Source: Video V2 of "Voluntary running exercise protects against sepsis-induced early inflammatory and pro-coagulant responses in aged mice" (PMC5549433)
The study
Male C57BL/6 mice are aged to 22 months, with or without voluntary wheel running from 20 months, then injected intraperitoneally with fecal slurry (septic) or sterile saline (control). Inflammation and blood flow are examined about 7 h later.

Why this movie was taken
It is the example for the control + exercise group (saline, running). The extensor digitorum longus muscle of an anaesthetised mouse was exposed, covered with a glass coverslip and filmed by intravital microscopy, epi-illuminated through a green filter. There is no fluorescent marker; red blood cells show where blood is and whether it moves. Single panel. The camera was rotated so most capillaries run horizontally, along the muscle fibres. Field width 835 µm (about 1.3 µm per pixel). The lower-right printed clock reads 02:04:47 to 02:05:07, about 20 s; what it is counted from is not stated, and the upper counter is unclear. Capillaries were counted live because recording degraded the image. The paper does not name the dark branching vessel at upper right.

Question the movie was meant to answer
In which capillaries are red blood cells moving, and in which are they stationary?

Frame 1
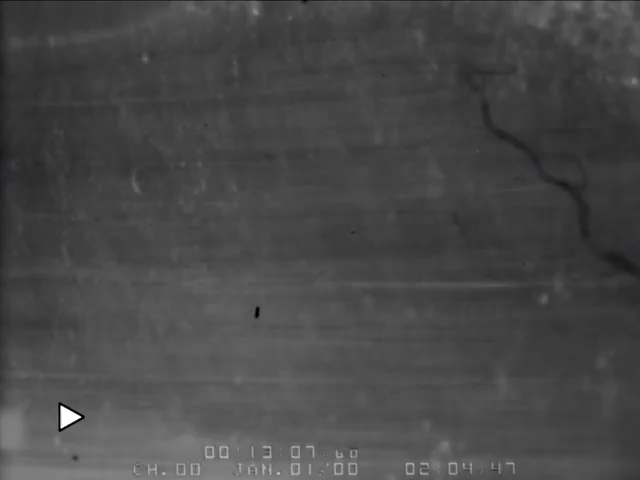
The extensor digitorum longus is a fast-twitch muscle whose long fibres are supplied by capillaries running alongside them, barely wide enough for red cells to pass in single file. Arterioles feed these capillaries and venules drain them, while oxygen leaves the red cells for the neighbouring fibres. Haemoglobin absorbs the green light, so blood darkens its vessel; plasma alone leaves almost no trace. In sepsis, studies of other tissues show capillaries stalling as platelets, leukocytes and stiffened red cells obstruct them. This aged runner received only saline, so it gives the non-septic reference for whether its capillaries carry moving cells.

The muscle looks structurally intact, its fibres lying parallel with faint dark lines between them that are probably red-cell-filled capillaries. The winding vessel crossing the fibres holds a continuous dark column of blood, and its breadth, roughly 10 µm or more, puts it above capillary size. Slender side branches join it and it thickens away from them, which would suit a collecting venule, but an arteriole dividing into capillaries would look similar; flow direction would separate the two. One frame shows where blood lies, not whether it moves, and a capillary without a dark line may be empty, plasma-filled or simply out of focus.

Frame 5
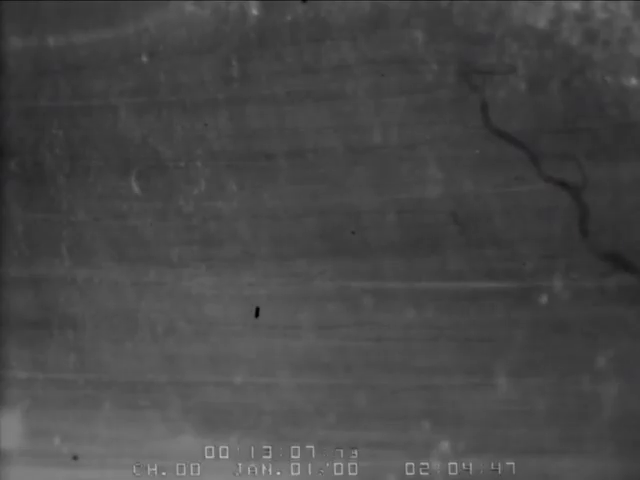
The muscle and its blood vessels show no resolvable change over this interval, probably little more than a tenth of a second. The fibres hold their position with no twitch, and the broad vessel keeps the same calibre and an unbroken column of red cells.

That stillness does not mean the blood has stopped. Red cells in resting muscle capillaries typically travel at around 100 to a few hundred µm/s in other work, so here a cell would advance only some 10 to 40 µm. Such a step shows up only if a plasma gap separates one cell from the next, and no gap can be followed along the faint lines between the fibres. In the broad vessel, closely packed cells could likewise stream past while the column looks constant. Flowing and stalled capillaries therefore cannot yet be told apart, and the vessel's flow direction, which would help separate arteriole from venule, remains unknown.

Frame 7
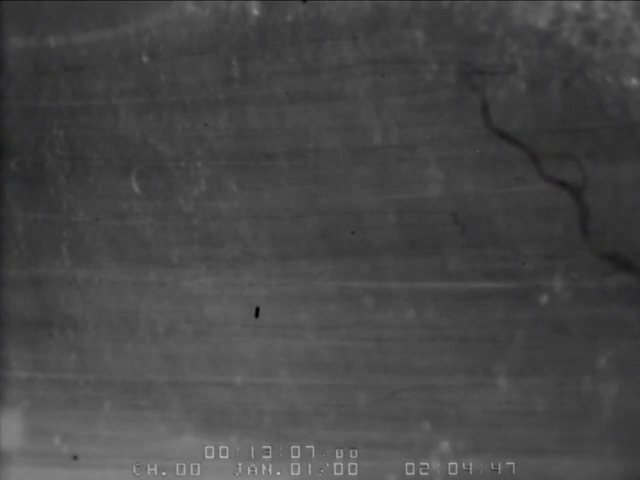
The muscle's circulation again shows no resolvable change, over an interval of probably less than a tenth of a second. Several faint capillaries stand out more clearly, but they do so together across the field and without a travelling front, so this is a gain in image sharpness and not new capillaries filling with red cells.

The clearer view does reveal some of the network's layout. Left of the broad vessel, a thin capillary running along the fibres turns abruptly into a short oblique segment, probably a cross-connection to a neighbouring capillary or a dip to another depth. In skeletal muscle generally, such links let red cells bypass a blocked path. Its dark line shows that it probably holds red cells, but no cell or plasma gap can be followed along it. Whether it is flowing or stalled, and which way the broad vessel carries blood, remain undecided.

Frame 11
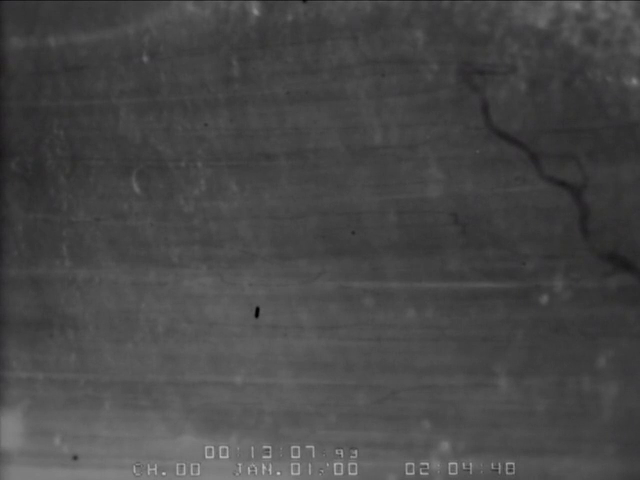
The muscle's capillaries now show the first sign of moving red cells. Over roughly a tenth of a second, the faint dark and pale detail along many lines between the fibres shifts along the fibres, away from the side where the broad vessel lies, while the tissue between the lines stays put. The steps fit speeds of tens of µm/s to somewhat above 100 µm/s. This shows only when many capillaries are taken together; one line followed alone is still too faint to class.

Beside the broad vessel, a slender branch appears to leave and rejoin it lower down, forming a small loop. If both ends do connect, and do not merely cross at different depths, blood has two parallel routes, with most probably taking the wider, lower-resistance one. The loop alone does not show which way the broad vessel flows. Below it, the vessel's column fades briefly before a thicker stretch. The pale part stays in place, so it is more likely a dip out of focus than a travelling plasma gap.

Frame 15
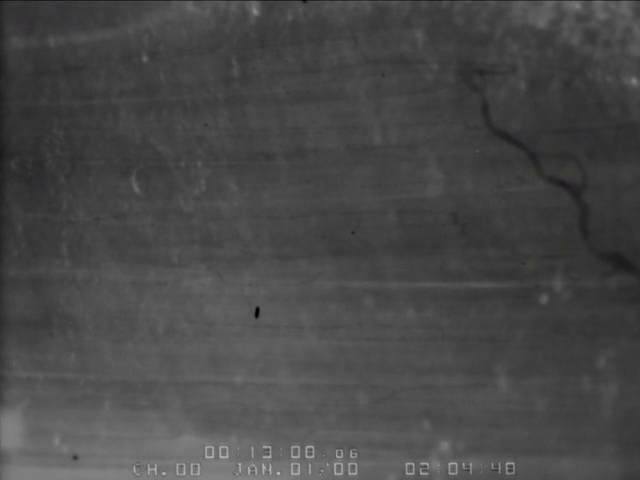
Red cells keep moving through the muscle's capillaries over about 0.13 s. Taken together, the fine detail along many lines advances again in the same direction, along the fibres and away from the broad vessel's side, at speeds that fit roughly 50 to 150 µm/s, or about 7 to 20 µm in this interval. Such steps are small enough to follow from frame to frame, so the limit is weak contrast between cells and plasma gaps, and no single capillary can yet be classed.

The broad vessel and its side loop stay filled with red cells at the same calibre. The pale stretch of the column has still not moved, which strengthens the reading that the vessel dips out of focus there. The stepped capillary left of the vessel looks fainter, but neighbouring fine detail softens with it, so this is probably lost image detail and not red cells leaving. The broad vessel's own flow direction is not yet visible.

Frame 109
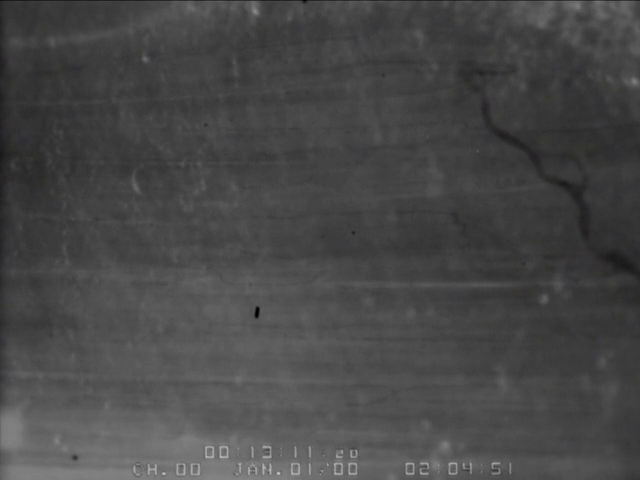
The muscle's capillaries are visibly perfused over these 3 s. Alternating red cells and plasma gaps run along many of the lines between the fibres, nearly all in the same direction, at about 50 to 160 µm/s. That is on the slow side of the 240 µm/s mean reported for resting rat spinotrapezius (PMC8087980). The stepped capillary also flows: a dark stretch followed by a paler one passes its step and continues along the fibres at about 100 µm/s, so its steady outline hides cells being replaced.

In the broad vessel a pale body, either a plasma gap or a leukocyte, travels from the wide end toward the narrow end at about 300 µm/s. Capillaries beginning beside it carry blood away from it. A vessel that flows toward its narrower branches and supplies capillaries is an arteriole.

Low in the muscle, a clear plasma stretch of very roughly 90 µm, followed by a dense column of red cells about 50 µm long, enters a capillary with an oblique step. The column has just crossed the step. Packing behind a clear gap suggests cells queueing behind a slow leukocyte, though no leukocyte is resolved.

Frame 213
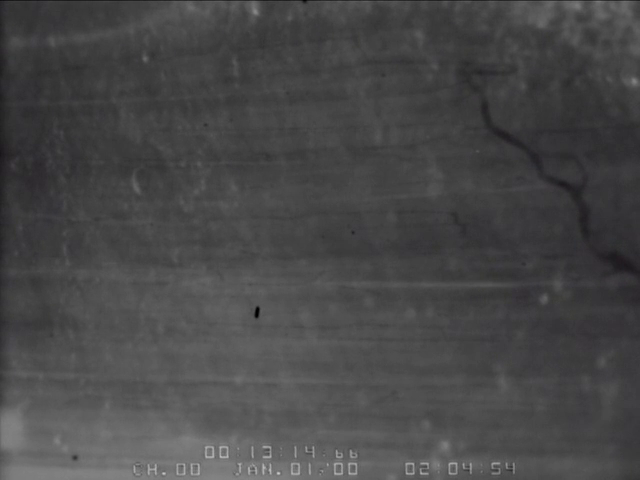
Capillary flow continues throughout these 3.5 s, and in the lower capillary the dense column of red cells is carried on along the fibres at about 100 µm/s. As the column and the clear gap ahead of it pass, that capillary's line first disappears, then darkens, then returns to its usual faint pattern, so here a vanishing line really is a stretch without red cells and not lost image detail. Once the column has rounded the far bend, cells behind it run faster, near 200 µm/s, while those beyond the bend stay slower. A slow, bulky leukocyte or packed cells adding resistance would explain the release, and a branch at the bend could explain the unequal speeds; both are guesses.

Elsewhere, red cells move along their capillaries at steady speeds of about 50 to 180 µm/s. One capillary running toward the upper part of the muscle is much slower near the arteriole, creeping at 30 to 40 µm/s in small stop-start steps.

The arteriole keeps its calibre within a few per cent and faint detail still streams toward its narrow end. Steady calibre with visible flow fits a quiet vessel; no pulsing of its wall is visible.

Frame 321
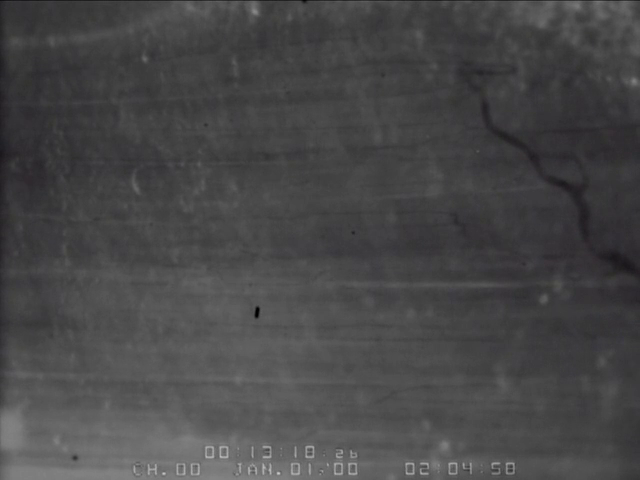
The stepped capillary clearly carries flowing blood in this interval: two pale plasma gaps pass along it one after the other, moving away from the step at about 130 µm/s. Part of its fainter look is therefore red cells giving way to plasma for a moment, and not only lost image detail. Its overall line persists because cells follow close behind.

A pale body also crosses the side loop from its lower junction with the arteriole to its upper one, about 110 µm in under 0.4 s, or roughly 300 µm/s. That shows that the loop is a true parallel channel open at both ends, carrying blood the same way as the arteriole beside it. Another pale body moves through the arteriole itself at a similar speed. These could be plasma gaps or leukocytes, which displace red cells; none lodges, which fits a non-septic animal.

The other capillaries keep their direction, and the lower capillary still runs at up to about 200 µm/s now that the dense column has left. The slow capillary in the upper muscle continues to creep at about 40 µm/s, so its fibres receive cells, but far fewer per second than their neighbours probably do.

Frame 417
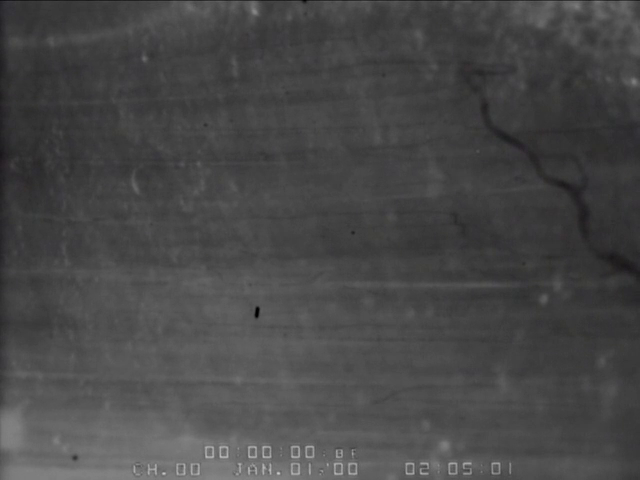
One capillary stops and restarts. In the lower middle of the muscle, red cells moving at about 60 to 70 µm/s slow over a few tenths of a second, stand still for about 1 s, then set off again in the same direction. The capillary running parallel to it, only some 15 to 20 µm away, keeps flowing at 60 to 80 µm/s throughout. In skeletal muscle generally, one terminal arteriole feeds a group of neighbouring capillaries, so its closing should slow them together. A halt in a single member points instead to a brief obstruction, or to a pressure balance between connected capillaries; neither cause is visible.

During the halt the pattern of dark cells and pale gaps simply freezes in place, which is what a stationary capillary looks like here and shows that the moving patterns elsewhere are real flow.

The arteriole keeps its calibre, and another pale body enters its side loop from the lower junction. The oblique line low in the muscle is part of the capillary that carried the dense column earlier, and red cells are still passing along it. The slow upper capillary still creeps at about 30 to 40 µm/s.

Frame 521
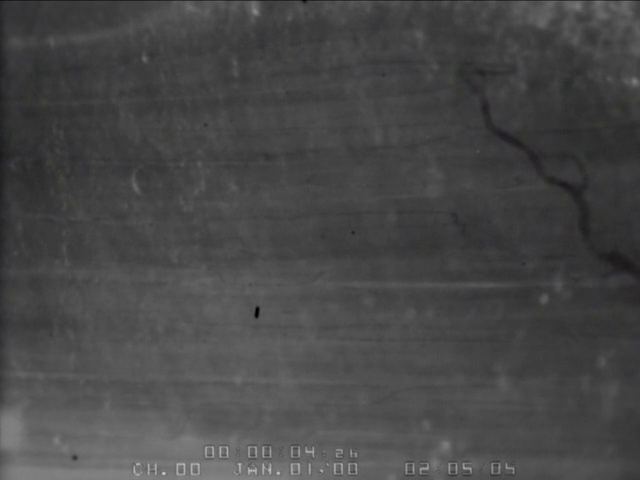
Red cells come to a stop in part of one capillary. The slow capillary in the upper muscle, in its stretch nearer the arteriole, falls from about 30 µm/s to about 20 µm/s and halts roughly a second before the end of this interval. Its dark cells and pale gaps then stay fixed, so red cells are still present but not being renewed. Farther along the same line, cells continue at about 110 µm/s, so that stretch must be fed by another branch, or be a second capillary overlying the first. Slow creep before the halt suggests that this segment had little pressure difference along it, but a partial plug would also do this.

Its neighbours are unaffected. The capillary that paused earlier is flowing again at about 60 µm/s, and red cells run through the others in the same direction as before. Another pale body passes right through the arteriole's side loop in about 0.4 s, and the arteriole keeps its calibre, so the feeding vessel has not visibly narrowed or stopped. The oblique line lower in the muscle varies in darkness as more or less densely packed cells flow through it. The stepped capillary shows no clear moving gap in this interval and cannot be judged here.

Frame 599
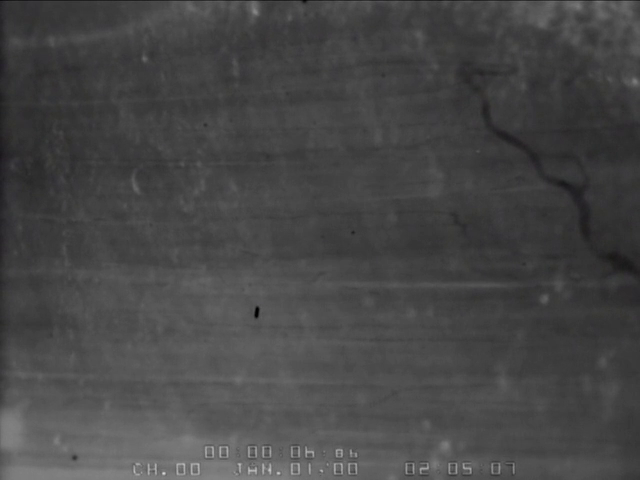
The halted stretch of the upper capillary remains stationary for these last 2 to 3 s, making at least 3 s without movement. Farther along its line red cells still pass at about 100 µm/s. In other work a capillary counts as non-flowing only after 10 s or more without movement (PMC8087980), so this pause may be an ordinary interruption; the movie ends before that can be decided.

The rest of the muscle stays perfused. Red cells move along the other readable capillaries at roughly 55 to 150 µm/s, still away from the arteriole's side. A pale body travels through the side loop, rejoins the arteriole at the upper junction and continues toward its narrow end, which confirms the loop as a bypass within the feeding vessel. The arteriole's calibre is the same as at the start.

No dark haze spreads beside the arteriole, so there is no sign of red cells escaping through its wall. Plasma leakage, a common early effect of sepsis, would be invisible without a tracer. A saline-injected aged runner thus has most of its visible capillaries flowing, with one segment at rest. The stepped capillary shows no clear moving gap at the end, so its latest state is uncertain.

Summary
Fast-twitch fibres of the extensor digitorum longus take oxygen from red cells passing through capillaries alongside them. Haemoglobin's green absorption makes red cells the contrast, so plasma gaps look pale.

From 02:04:47 to 02:05:07, this saline-injected aged runner's muscle was perfused. Red cells and plasma gaps ran along many capillaries, nearly all in one direction along the fibres, at about 50 to 200 µm/s. The broad vessel carried pale bodies from its wide end toward its narrow end at about 150 to 300 µm/s, and capillaries beginning beside it flowed away from it, so it is most likely a feeding arteriole. Its calibre held within a few per cent. Four pale bodies entered its side loop at the lower junction, and at least three crossed to the upper one, so the loop is an open parallel channel.

Flow was uneven. From about 02:04:49 to 02:04:56 a long plasma gap and a dense column of red cells travelled through the lower capillary with the oblique step, and cells upstream ran faster once the column had rounded the far bend. At about 02:05:00 one capillary paused for about 1 s and restarted while its parallel neighbour kept flowing. An upper capillary's stretch nearer the arteriole crept at about 30 µm/s and stopped near 02:05:04. The fibres themselves did not visibly twitch or drift.

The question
The movie does answer it for the clearer capillaries. Red cells moved in most of them: roughly 6 to 14 moving lines could be counted across the muscle at different positions, though close lines can merge. The stepped capillary flowed at about 02:04:49 to 02:04:51 and 02:04:55 to 02:04:58; later it could not be judged. One segment, the upper capillary's stretch nearer the arteriole, was stationary from about 02:05:04 to the end, at least 3 s. A second capillary was stationary only briefly, for about 1 s. A short dark segment beside the pale stretch of the arteriole showed no movement but was too faint to class, and capillaries without red cells cannot be counted. The same analysis found abundant flow in the study's control movie and almost none along the fibres in its septic movie, where stoppage is described as high. This one field therefore supports normal perfusion in the saline-injected runner, but cannot show an effect of exercise.

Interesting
1. The upper capillary stopped while cells farther along its line kept moving at about 100 µm/s. A second inflow, or an overlying capillary, would explain this, and either a small pressure difference or a plug could have caused the halt. I am confident of the halt, not of its cause. Fluorescent plasma dextran with depth-resolved imaging, plus platelet and leukocyte labels, would separate these. In septic mouse muscle, platelets adhering to the wall plug capillaries (PMC5618077), so the same labels would show whether pauses in healthy muscle differ.

2. The dense column behind a long plasma gap looks like red cells queueing behind a slow leukocyte. I am confident that it moved and moderately sure that flow behind it then sped up, but no leukocyte was resolved. Labelling leukocytes while tracking red cells would test this.

3. Bright rounded bodies cluster in the tissue above the arteriole. They could be fat cells, which often accumulate around muscle with age, but connective tissue or trapped bubbles could look similar, so my confidence is low. A lipid dye such as BODIPY, compared between young, sedentary and running aged mice, would identify them and test an effect of exercise.

